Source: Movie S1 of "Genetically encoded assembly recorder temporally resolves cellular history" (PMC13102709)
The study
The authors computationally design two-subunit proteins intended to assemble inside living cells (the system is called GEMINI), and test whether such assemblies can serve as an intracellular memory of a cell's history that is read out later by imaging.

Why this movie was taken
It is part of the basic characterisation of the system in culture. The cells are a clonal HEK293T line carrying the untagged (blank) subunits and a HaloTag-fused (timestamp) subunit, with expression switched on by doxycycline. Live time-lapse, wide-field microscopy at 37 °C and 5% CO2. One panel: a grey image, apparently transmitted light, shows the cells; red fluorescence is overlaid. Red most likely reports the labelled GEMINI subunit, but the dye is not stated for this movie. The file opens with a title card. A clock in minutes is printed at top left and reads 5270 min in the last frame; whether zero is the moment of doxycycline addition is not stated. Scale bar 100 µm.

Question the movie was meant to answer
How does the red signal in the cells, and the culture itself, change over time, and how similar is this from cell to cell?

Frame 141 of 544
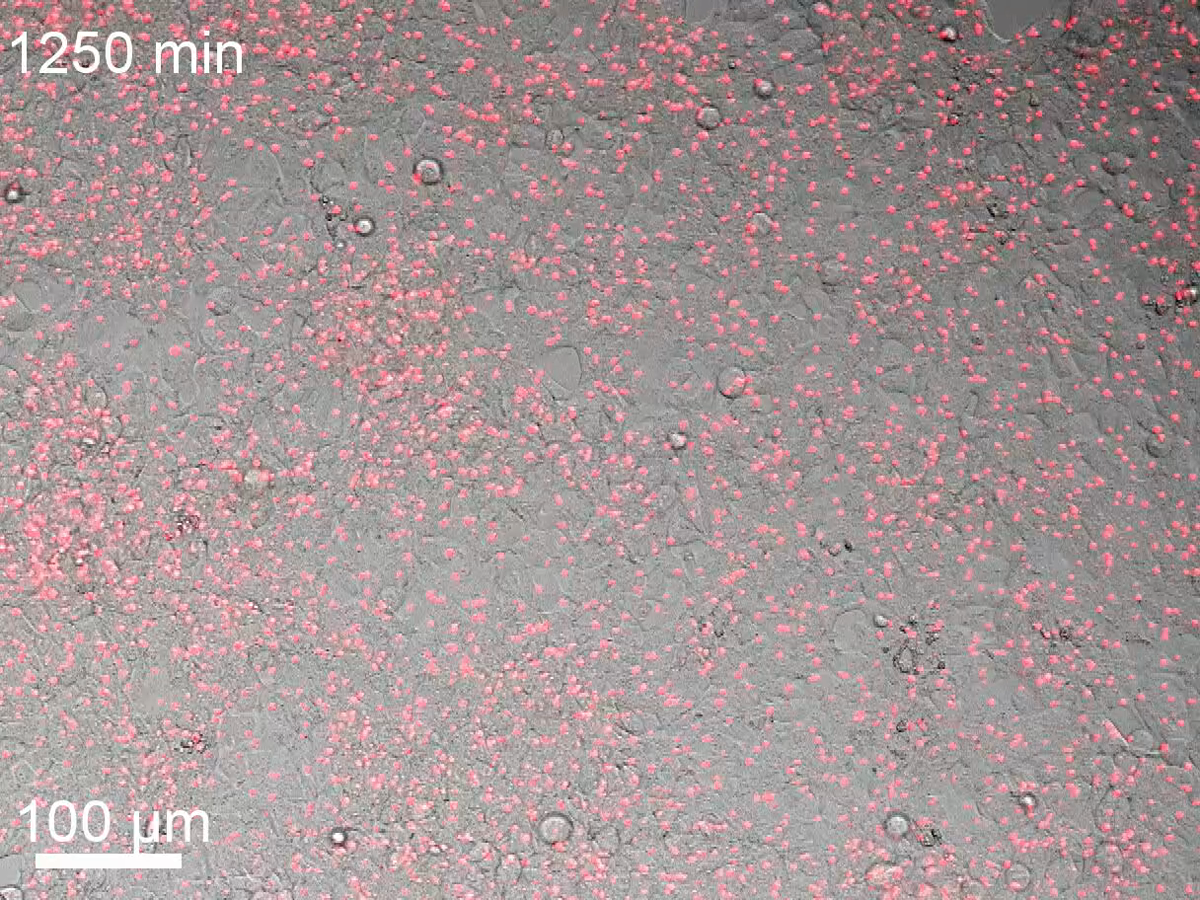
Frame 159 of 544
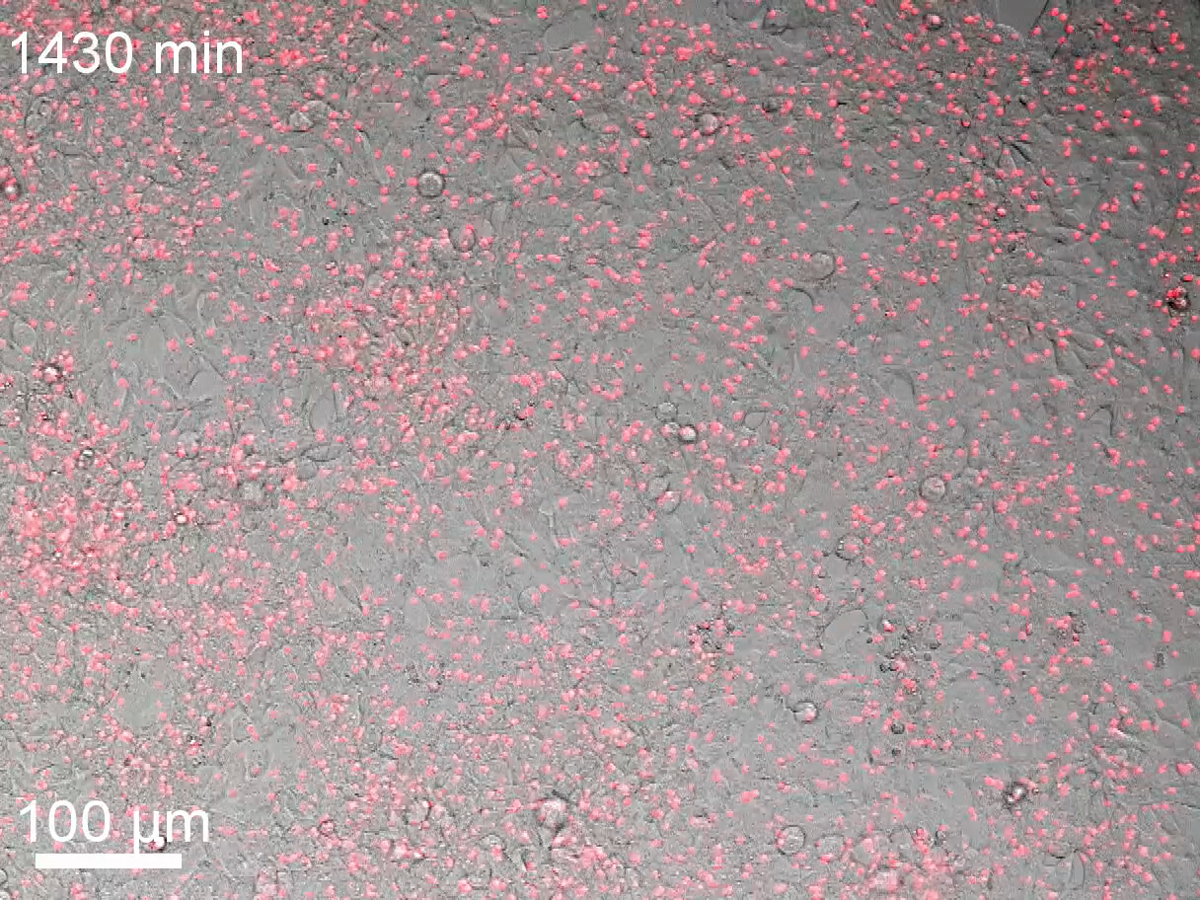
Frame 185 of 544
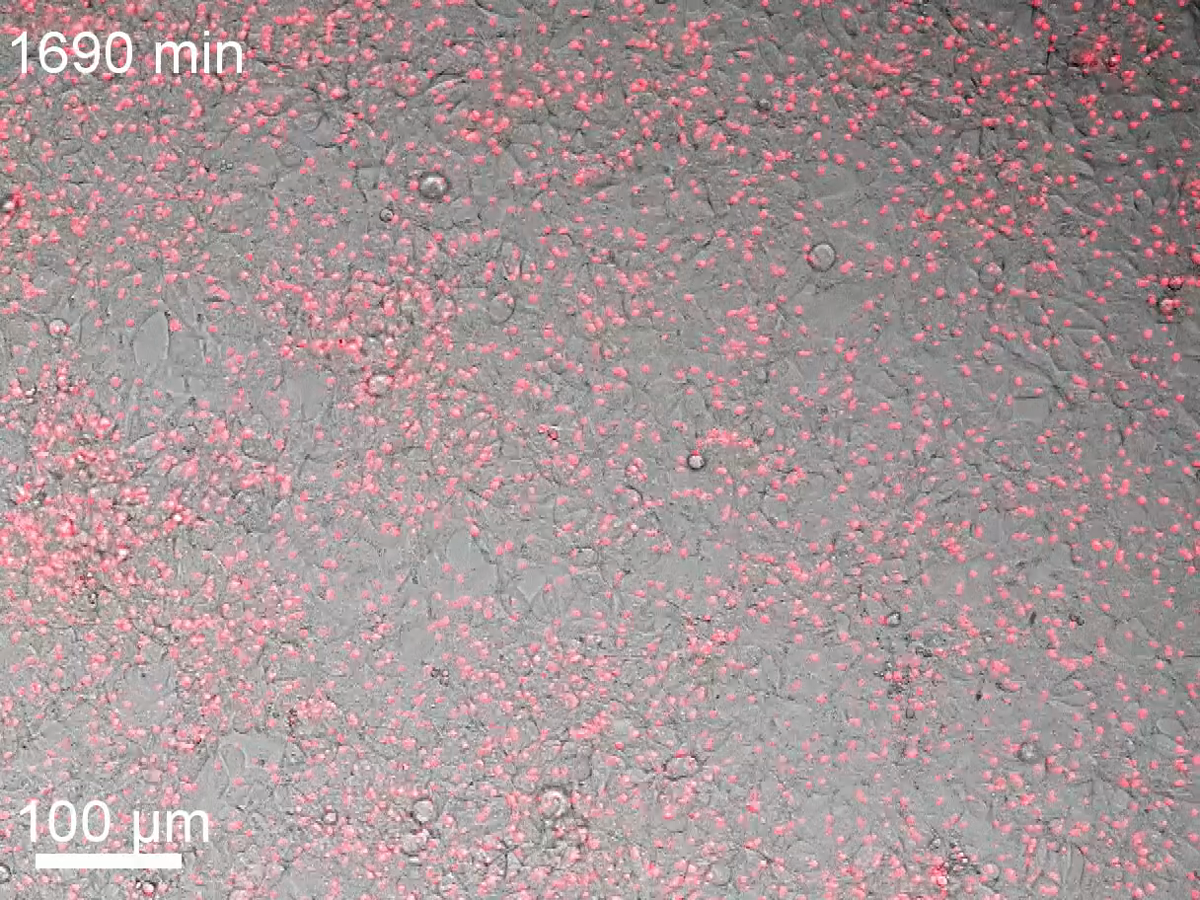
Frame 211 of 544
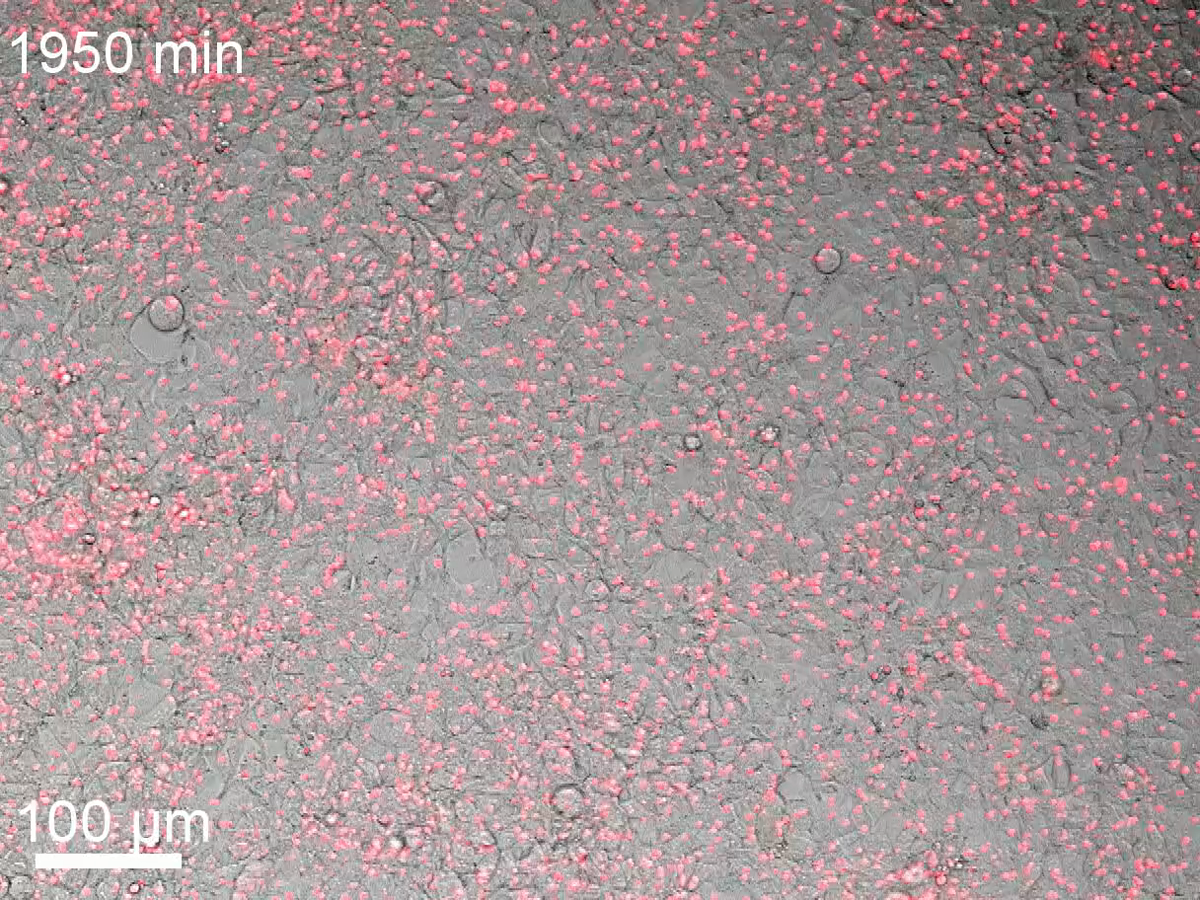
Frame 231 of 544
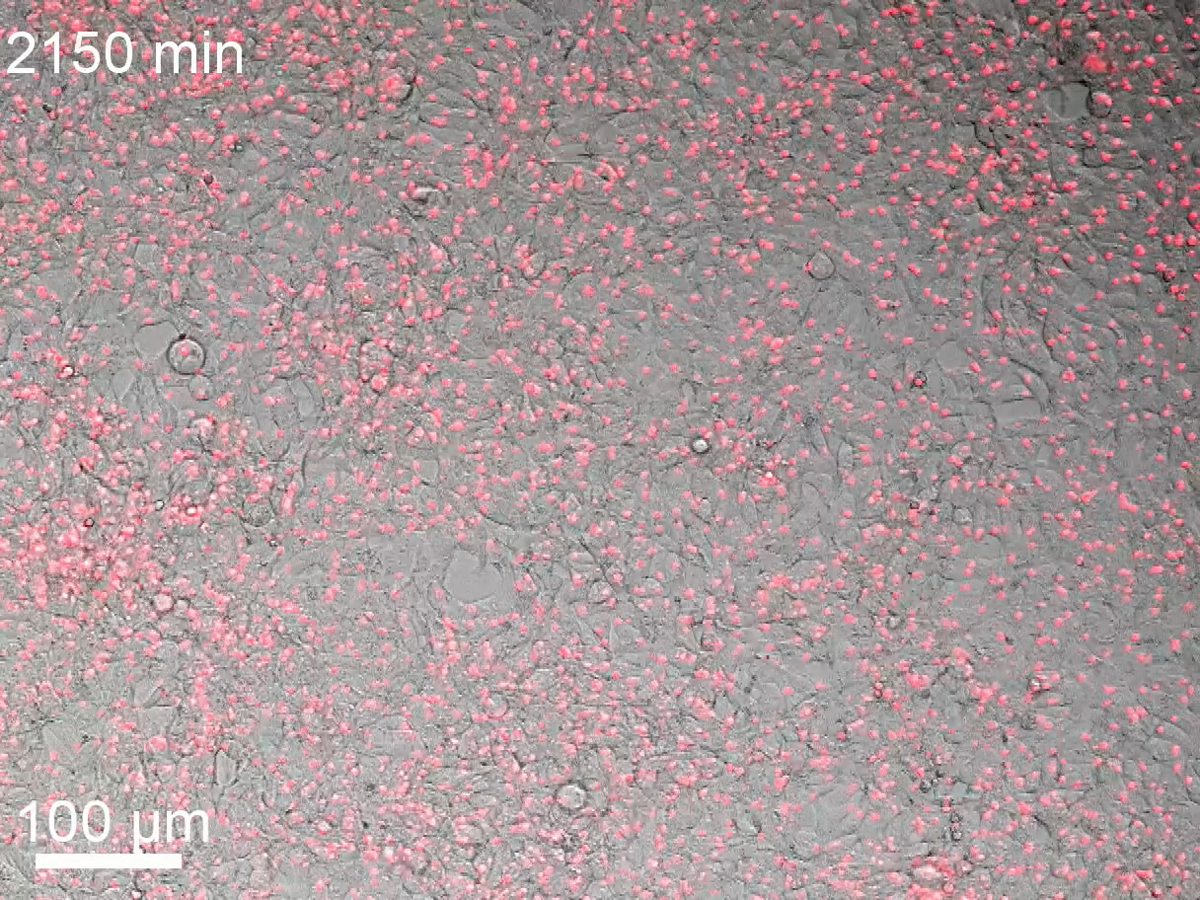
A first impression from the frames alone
Assembly number is almost fixed for about 67 h after an early nucleation phase. The notes record a steep rise in puncta until about 400-580 min, then only about a tenth more between 1250 and 5260 min. Dividing HEK293T cells should produce daughters without an assembly that later nucleate one, so the count should climb. A nearly flat count suggests one of four things: divisions largely stopped, cells held several assemblies and shared them out, new nucleation was balanced by loss, or synthesis fell too low to nucleate. Each has a different consequence for a memory device, because assembly-free daughters would carry no record of the past. Overlap of puncta in a thickening sheet could also hide a real increase.

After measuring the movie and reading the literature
Early burst of assemblies, then a plateau
In one field, the designed protein bodies nearly all appear in the first day and the number counted then rises only about a tenth over some 65 hours; the paper already plots this plateau, and the movie cannot say whether new daughter cells lack a body, because cells cannot be counted in it.

What cannot be tested comes first. This movie has no nuclear label, so neither divisions nor body-free cells can be counted; my detector for rounded cells failed. It is one field in one movie.

The observation itself is right. Counted with one threshold, red bodies go from none to 1391 at frame 64 and 2338 at frame 136. In a fixed sub-region averaged over 20-frame windows they then rise from 1369 to 1489, about 9%, by the end.

Crowding does not hide a doubling. Of 1000 real bodies pasted into a frame, 605 were recovered at frame 141 and 537 at frame 542. A doubling would have added about a thousand to the count. A true rise of up to perhaps a quarter could be missed.

I also searched for newborn bodies. There were 74 in the window starting at frame 60, 22 at frame 100, and 3-8 in each of seven later windows. Run backwards in time, the search gave 1-5, so at frames 141 and 260 births are not above noise. It went against me in one respect: only 11-19 of 60 synthetic newborns were found, and 4 or fewer of 60 at half brightness. As the display contrast also changes as bodies brighten, I can say that the early burst ends, not that late births are rare.

On cause, synthesis does not stop early: Movie S2, Fig. S4b and Extended Data Fig. 4 show bodies growing for two days and later. Sharing of several bodies is minor, since about 81% of profiled cells hold one. What remains is limited division in a packed sheet, little new nucleation, births balanced by losses, or daughters without a body. I favour the first two together at 60%, by inference.

The paper reports the finding. It says nucleation plateaus at about 10 hours, citing this movie, and Fig. 1e plots number to about 85 hours with a fast rise and slow climb. Fig. S2b appears to show the same field. The body passes to one daughter. The open point is the other daughter. Cell density rises nearly fourfold in 45 hours in a sparser culture, while Fig. 1e rises about 1.3-fold between 10 and 45 hours, but these are different experiments. The consequence is in print: an intact assembly leaves one daughter empty (XRI), as aggresomes do in HEK293 cells.

Verdict: real, ordinary, and already plotted by the authors.

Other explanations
1. Overlap hides a real doubling: 7%. Against: paste-in recovery is nearly constant (605 and 537 of 1000). It could hide up to about a 25% true rise. 
2. Cells keep dividing and many daughters stay body-free: 15-20%. For: one daughter gets the body, and in a sparser culture density rises about 3.8-fold in 45 h, while the Fig. 1e count rises about 1.3-fold from 10 to 45 h. Against: different experiments and starting densities; abundant bodies in the 45 h image of a check. Untested here. 
3. New nucleation balanced by loss: 10%, raised after a check. Late births and fading losses are both low (3-8 and 1-5 per window), but the search finds at most about a third of normal newborns. 
4. Synthesis too low to nucleate: 5%. Against: growth to about 43-45 h in Movie S2 and Fig. S4b, and bands recorded 48-96 h after doxycycline in Extended Data Fig. 4, so bodies still grow late. Slower synthesis remains possible. 
5. Several bodies per cell shared out: 3-5%. Against: about 81% of profiled cells hold one and about 16% two (2617 particles, 2352 cells, Fig. S4a). 
6. Display contrast hides late faint bodies: contributes to the missed births; alone it is unlikely to make the plateau, since growing bodies should later cross threshold.

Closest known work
Nearest: PMC13102709 (opened, source): the same plateau, plotted, and one-daughter inheritance. Left as new: nothing in the count itself; only the fraction of body-free daughters, which neither the passages read nor this movie measures. 
PMC10188365 (opened, XRI): states that an assembly staying intact leaves one daughter XRI-free; same consequence, argued rather than counted. 
PMC1750924 (opened): aggresomes in HEK293 and other cells go to one daughter only; disordered aggregates, not designed crystals. 
PMC4674680 (opened, PAK4/Inka1): crystals increase in number and size over 1-5 days, often several per cell; no early plateau described in the passages read. 
PMC13102694 (opened, CytoTape): cell-to-cell variability in nucleation onset; no comparable count in the passages read.

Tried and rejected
Ring detector for rounded (mitotic) cells: counts rise together with transmitted-light contrast, uninformative. Looking for divisions by eye in two series: a few round cells, no rate can be given. 
Birth search as proof that late nucleation is rare: rejected after the synthetic test, 11-19 of 60 found at normal brightness and 4 or fewer of 60 at half brightness. The synthetic bodies were placed at random, including on crowded spots that the isolation rule excludes, and their growth rate was my assumption. 
Motion drop as evidence of fewer divisions: weak, kept only as context. First paste-in script returned nothing, rewritten. One search gave only unrelated galectin-10 papers.

